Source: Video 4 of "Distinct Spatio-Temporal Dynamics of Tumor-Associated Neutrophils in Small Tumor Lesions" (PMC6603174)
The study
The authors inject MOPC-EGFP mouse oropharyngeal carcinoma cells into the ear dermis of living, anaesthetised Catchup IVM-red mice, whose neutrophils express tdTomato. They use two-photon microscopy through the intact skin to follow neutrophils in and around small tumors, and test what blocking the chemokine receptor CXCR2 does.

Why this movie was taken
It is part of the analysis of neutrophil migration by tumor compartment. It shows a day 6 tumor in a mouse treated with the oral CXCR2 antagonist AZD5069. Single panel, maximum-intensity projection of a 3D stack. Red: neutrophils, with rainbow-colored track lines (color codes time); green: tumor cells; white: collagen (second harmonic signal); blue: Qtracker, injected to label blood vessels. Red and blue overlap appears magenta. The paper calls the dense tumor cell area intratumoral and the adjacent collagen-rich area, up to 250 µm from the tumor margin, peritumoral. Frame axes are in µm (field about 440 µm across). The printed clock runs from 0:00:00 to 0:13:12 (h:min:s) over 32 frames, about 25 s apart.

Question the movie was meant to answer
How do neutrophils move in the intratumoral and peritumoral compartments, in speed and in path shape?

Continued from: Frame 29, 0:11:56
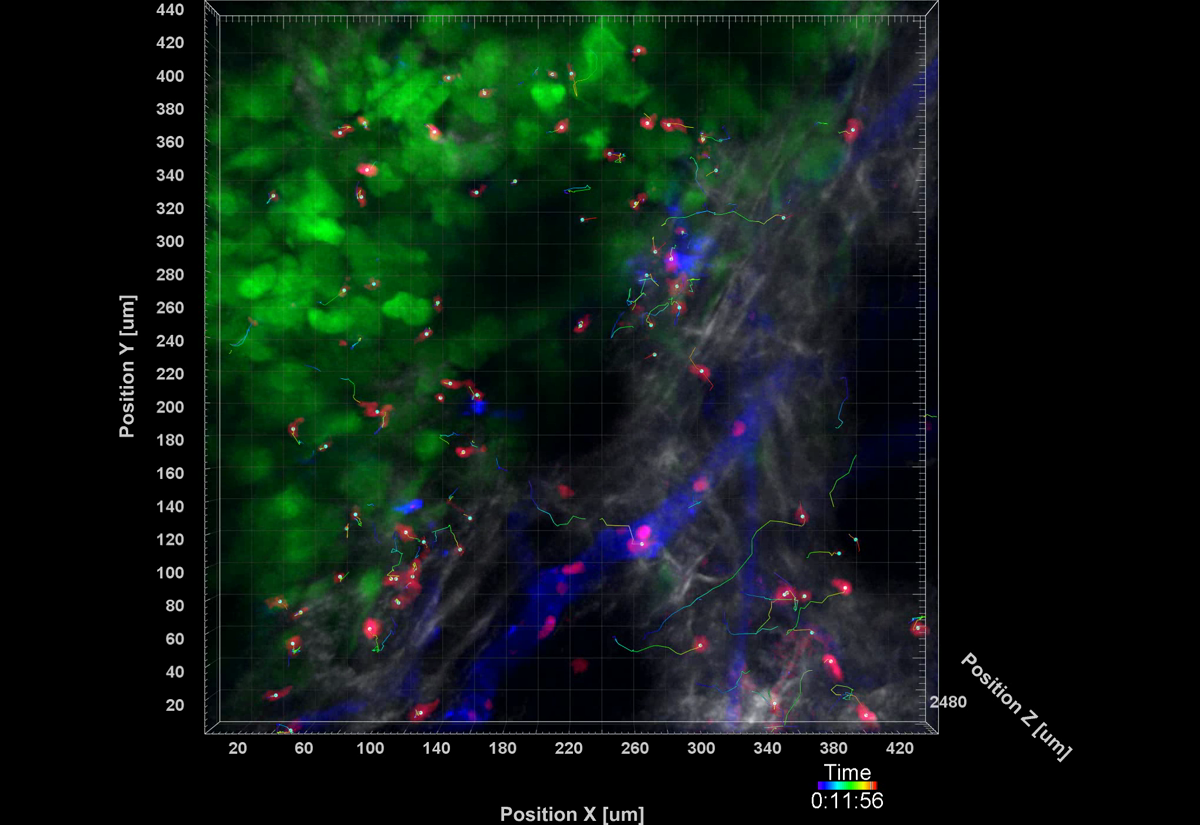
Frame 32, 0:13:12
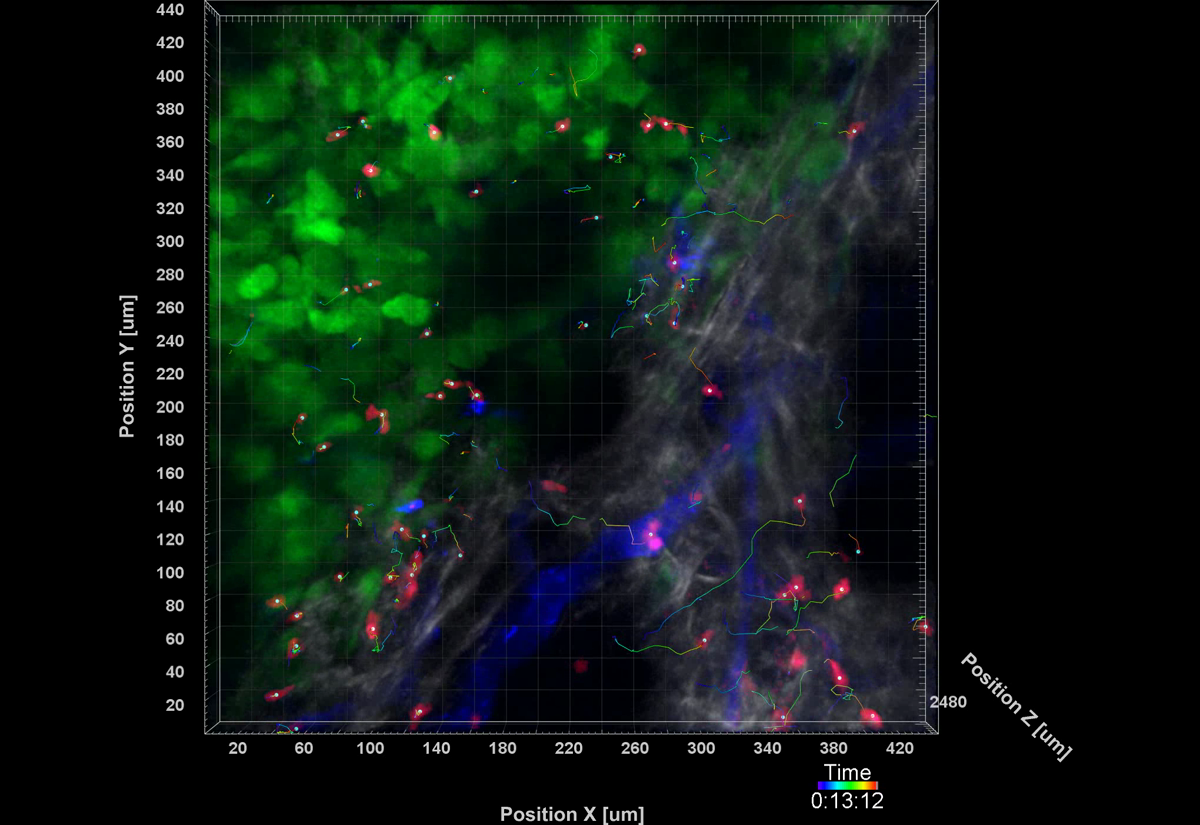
The venule appears to hold some neutrophils at its bend while others stream past. The tracked cell there shifts only about 8 µm in 76 s, with a bright group around it at every step, even as a dense wave fills the lumen and largely clears. If it is the same cell, it is adhering or crawling slowly, so my earlier "no lasting arrest" was too strong. Integrins engaged without CXCR2 could hold it, but whether it lies inside or outside the wall remains unresolved.

In the stroma, the neutrophil that left the tumor-edge ring slows from about 16 to 8 µm/min as it nears the venule. The re-formed distal cluster stays in contact, and another cell advances about 12 µm. Beside a collagen fiber, a faint drawn-out neutrophil becomes a compact, rounded cell, either pulling itself out of a narrow space or rising into view. Most intratumoral neutrophils that can still be followed shift under 5 µm, one about 9 µm. Several vanish as tumor-cell signal also fades, probably a depth shift rather than departure.

Under CXCR2 blockade, then, confined intratumoral movement contrasts with longer, intermittent peritumoral runs; without a control, the drug's contribution remains unknown.

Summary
In this six-day carcinoma, neutrophils behave according to their surroundings while AZD5069 blocks CXCR2. Among densely packed tumor cells, most crawl in place. Several near the tumor core stay within about 7 µm of their starting points for nearly the whole movie. One at the far side goes out about 13 µm and returns by the same route (0:00:00 to 0:06:49), and one probably squeezes past a carcinoma cell (0:06:49 to 0:08:31). In the collagen-rich dermis, actin-driven amoeboid crawling alternates runs with pauses. One cell below the venule covers about 90 µm net between 0:03:24 and 0:10:13, then slows to about 5 µm/min. Another apparently travels nearly 60 µm from the tumor margin to the venule by 0:10:13. Neighbours run and stall out of phase, so local matrix, local cues or cell-intrinsic switching probably sets their pace. Contacts form and dissolve: a distal cluster gathers (0:06:49), loses one member by 0:10:13 and gains another by 0:11:56, and a tumor-edge ring opens (0:08:31 to 0:10:13). In the venule, neutrophils pass in waves, dense at 0:06:49 and sparse at 0:10:13, with a few possibly adhering late at the bend. No exit through the wall is clearly seen.

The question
Largely answered for this one tumor. Intratumoral neutrophils are slow and tortuous: they typically shift 1-2 µm, and usually less than 7 µm, in 1.7 min, crawl at about 2 µm/min along the path, and have a net-to-path ratio near 0.24; a few move 10-14 µm. Neutrophils in the collagen beyond the tumor border typically shift about 9 µm in 1.7 min, crawl at about 7 µm/min along the path, and take straighter courses (ratio near 0.7). About a quarter of their 1.7 min intervals exceed 8 µm/min net, with bursts of about 25 µm/min, and some cells stall. Cells near the tumor border move more like intratumoral ones, so where the border is drawn affects the contrast. The drawn tracks show the difference at 0:00:00, and 0:03:24, 0:06:49 and 0:10:13 show the movement itself. These projected speeds miss depth, and the late depth shift weakens 0:13:12. With no matched control, the drug's effect cannot be judged; neutrophils inside the study's separate day 20 tumor, whose legend names no antagonist, are also nearly sessile, so confinement need not come from CXCR2 blockade.

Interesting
1. A stromal neutrophil leaves the tumor margin and reaches the venule (0:00:00 to 0:10:13). It could be perivascular crawling or re-entry into blood. The approach is likely, but its path joins two tracks at 0:08:31, and the later track may have switched to a blood-borne cell. Photoconverting stromal neutrophils, with a labelled endothelium and depth-resolved imaging, would test this.

2. Neutrophils briefly ring a spot beside a Qtracker-filled patch at the tumor edge (0:08:31), and one leaves toward the venule (0:10:13 to 0:13:12). They may have been inspecting a dying cell or debris, with LTB4 perhaps recruiting them. The ring is fairly clear, its cause speculative. A death dye and BLT1 blockade would test it.

3. Venular neutrophils come in waves, while some seem to persist at the bend (0:11:56 to 0:13:12). Disturbed flow or local adhesion molecules could hold them without CXCR2. The waves are clear, but sparse sampling makes adhesion moderately uncertain. Rolling with few adherent cells is also seen in healthy mouse ear venules [PMC7700516], so it need not reflect the drug. Faster imaging, with selectin or integrin blockade and vehicle controls, would separate rolling, arrest and flow.

